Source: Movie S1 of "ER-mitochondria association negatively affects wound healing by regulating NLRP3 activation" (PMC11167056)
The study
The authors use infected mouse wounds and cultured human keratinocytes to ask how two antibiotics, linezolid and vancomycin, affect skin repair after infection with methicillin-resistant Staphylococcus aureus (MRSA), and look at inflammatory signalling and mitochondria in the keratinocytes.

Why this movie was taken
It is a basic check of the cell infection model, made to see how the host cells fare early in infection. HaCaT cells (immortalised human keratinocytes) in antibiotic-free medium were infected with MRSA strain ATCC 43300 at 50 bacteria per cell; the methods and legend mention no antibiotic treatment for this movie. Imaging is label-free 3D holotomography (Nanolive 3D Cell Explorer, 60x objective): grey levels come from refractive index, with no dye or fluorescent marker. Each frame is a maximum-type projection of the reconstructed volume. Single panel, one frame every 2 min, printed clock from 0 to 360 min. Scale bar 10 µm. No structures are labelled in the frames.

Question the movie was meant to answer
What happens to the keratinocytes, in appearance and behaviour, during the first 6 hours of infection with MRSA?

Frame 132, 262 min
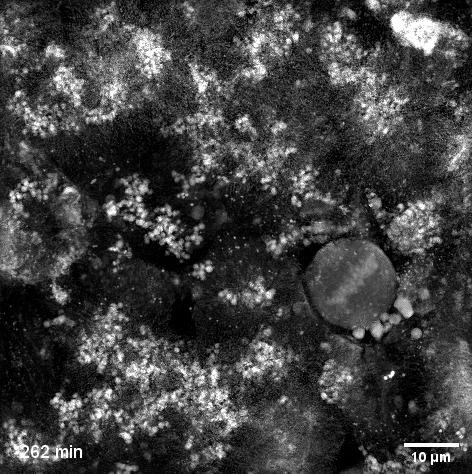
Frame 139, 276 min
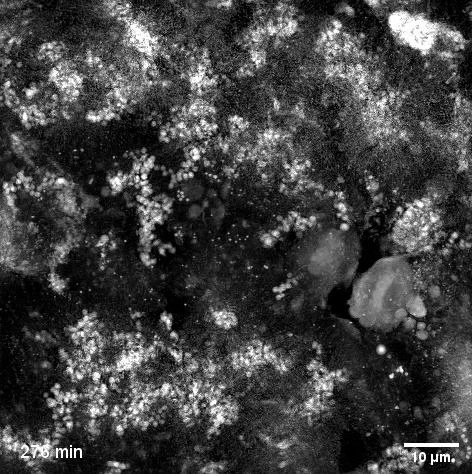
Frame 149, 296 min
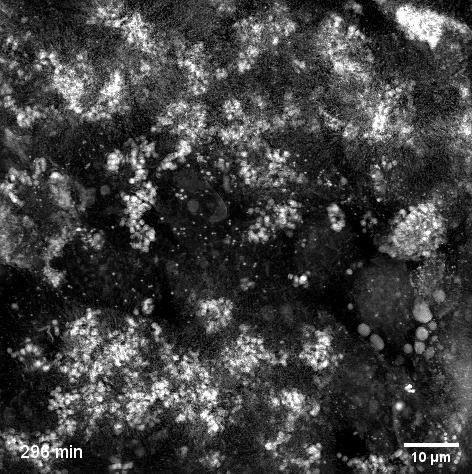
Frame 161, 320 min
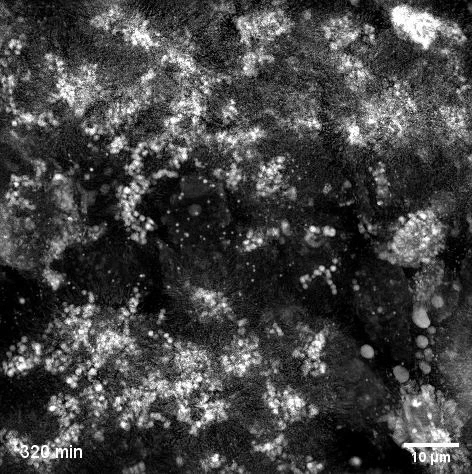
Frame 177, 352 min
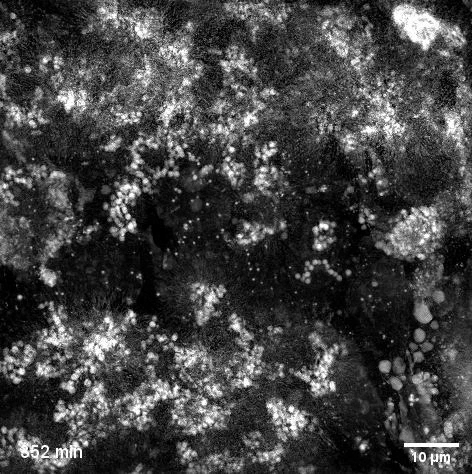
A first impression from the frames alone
MRSA growth appears to stall in the last 50–100 min. Frames: the open chain seen from about 308 min is thin enough for single cocci to be resolved. It bends and rearranges but keeps roughly the same length and about the same number of cocci to 360 min. The large masses cover broadly similar areas at 262 and 360 min. Earlier notes estimated local doubling at 30–40 min, and at that pace the chain should have more than doubled in 52 min. Inference: the bacteria may be entering stationary phase through nutrient or oxygen depletion or acidification of the medium. This particular group might also be restrained by its location in or on a host cell. The notes mention little net growth only in passing. If the stall is real, the bacteria's physiology and secreted toxin mix may change just when late host injury appears. Loss of cocci from the imaged depth and overlap within the masses could hide growth, so the resolved chain is the best evidence.

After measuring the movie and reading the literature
Bacterial spread slows late, but not everywhere
In one film of MRSA on skin cells, four of six small bacterial groups gained almost no area in the last hour while two kept growing more slowly than early clusters, so growth seems to slow unevenly, possibly because the crowded culture is running short of food or oxygen.

Does the MRSA covering these keratinocytes stop multiplying late in the film? The tests that would decide it, bacterial volume, CFU, and medium pH, glucose and oxygen, cannot be run on one projected movie. What follows concerns visible area and counts in one field.

The small chain noted by the first reader does stay nearly constant. By eye it has about 13-15 cocci at 302 min and about 15 at 360; a four-bead arm remains recognisable and a nearby single coccus stays single. A detector count rises from 10 to 13 with an interval including both zero and slow growth. Early doubling every 30-40 min would have roughly tripled it.

But the chain is not representative of every group. Of six small groups scored over 302-360 min, four show no clear growth (the column gains only about 0.1 doublings/h), and two still enlarge: a clump at 0.4-0.9/h and a ring-like group beside the chain at 0.7-0.8/h, though the ring also turns and unstacks. Two clear early clusters enlarged faster, at 1.6-2.3/h; two other early boxes were too noisy for firm rates.

Across the field, fast growth becomes rarer. Windows above 1 doubling/h number 10 of 21 at 94-126 min, 19 of 47 at 232-264 and 4 of 50 at 328-360. The lower mass falls from 0.94 to 0.65 to 0.02 and 0.11/h in successive half-hours from 232 min, the upper mass from 1.08 to about zero. Crowding and drifting clusters weaken these figures: projected masses cannot show arrest, and the window median had already fallen by 264-296 min. Cocci patterns persist longer after 310 min, but they also did at 80-110 min, during growth, so I give that little weight. Slowing therefore begins somewhere in 265-300 min and is uneven.

The simplest cause is a culture nearing saturation. The inoculum was 50 per cell and, by the general protocol, not washed away; with assumed cell number and volume, five or six doublings would bring it near saturation at 4-5 h. The paper's Fig. 3b-c shows infected cultures acidifying medium faster, which is compatible but cannot identify a limiting factor. Still-growing neighbours count against a purely shared cause, so I hold it at 55%. Hidden growth, local differences, lost daughters and light effects remain possible. The link to toxins and late host injury is untested.

The paper uses the film only for host mitoses and shows no in-vitro bacterial growth curve in what I read or viewed. Saturation of S. aureus in cell-culture medium is known (PMC3849228). The useful residue is a caution: bacteria may not be growing at a constant rate throughout this 6 h assay.

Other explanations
1. Projection, crowding and movement hide continuing growth (25% as main cause). For: the masses are thick and maximum-projected; fixed boxes gain and lose drifting clusters; 2 of 6 groups still enlarge. Against: the open chain is resolved and would have roughly tripled at 30-40 min per doubling. 
2. Group-to-group differences: local oxygen or nutrient shortage, host restraint or uptake, or a non-dividing fraction (10%). For: the chain is flat while the neighbouring ring group enlarges at about 0.7-0.8/h. Against: both large masses also level off; the ring's gain is partly unstacking. Depth and intracellular position are unknown. 
3. Daughters leave the chain (5%). For: loose cocci and fragments move nearby. Against: the four-bead arm stays recognisable. 
4. Light, temperature or stage effect (5%). No unilluminated field. A keratinocyte still divided at about 276 min, weakly against. 
Settling of bacteria from the medium may inflate early rates, adding to any apparent slowing; isolated clusters nevertheless enlarge in place.

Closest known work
Nearest: PMC3849228 (passages opened), S. aureus COL and HG001 growing in the cell-culture medium RPMI, depleting glucose and reaching stationary phase. Same: cell-culture medium, growth then saturation. Differs: shaken flasks, no host cells, no imaging; its pH did not fall. What is left as new: only that uneven slowing is visible at cluster level on keratinocytes in one film, without a tested cause. 
PMC8426923 (opened): 6 h time-lapse of S. aureus microcolonies on agarose; no host cells; no late stall in the passages read. 
PMC8907419 (opened): keratinocytes at MOI 10 or 100, extracellular bacteria killed after 2 h. 
PMC7667020 and PMC10315490 (opened): excess glucose lowers S. aureus growth or survival in broth; untested here. PMC6486602 (opened): MRSA growth over 5 h in RPMI-based medium, no host cells. 
PMC10433743 (not opened, abstract): holotomography of Toxoplasma in host cells.

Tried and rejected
My first draft claimed near-arrest across the field; scoring more groups at three thresholds, with and without background subtraction, found 2 of 6 still enlarging, so the claim was narrowed from stopping to uneven slowing and its probability cut from 75% to 55%. Whole-field peak count rejected: it saturates, and about 247 peaks exist before bacteria settle. Texture persistence downgraded: it was also high early, during growth. Lower mass at 262 versus 360 min rejected as evidence: it still gained area until about 292 min and is crowded. Ten literature searches, eight of them on S. aureus growth, found no report of this slowing in filmed keratinocyte infection.

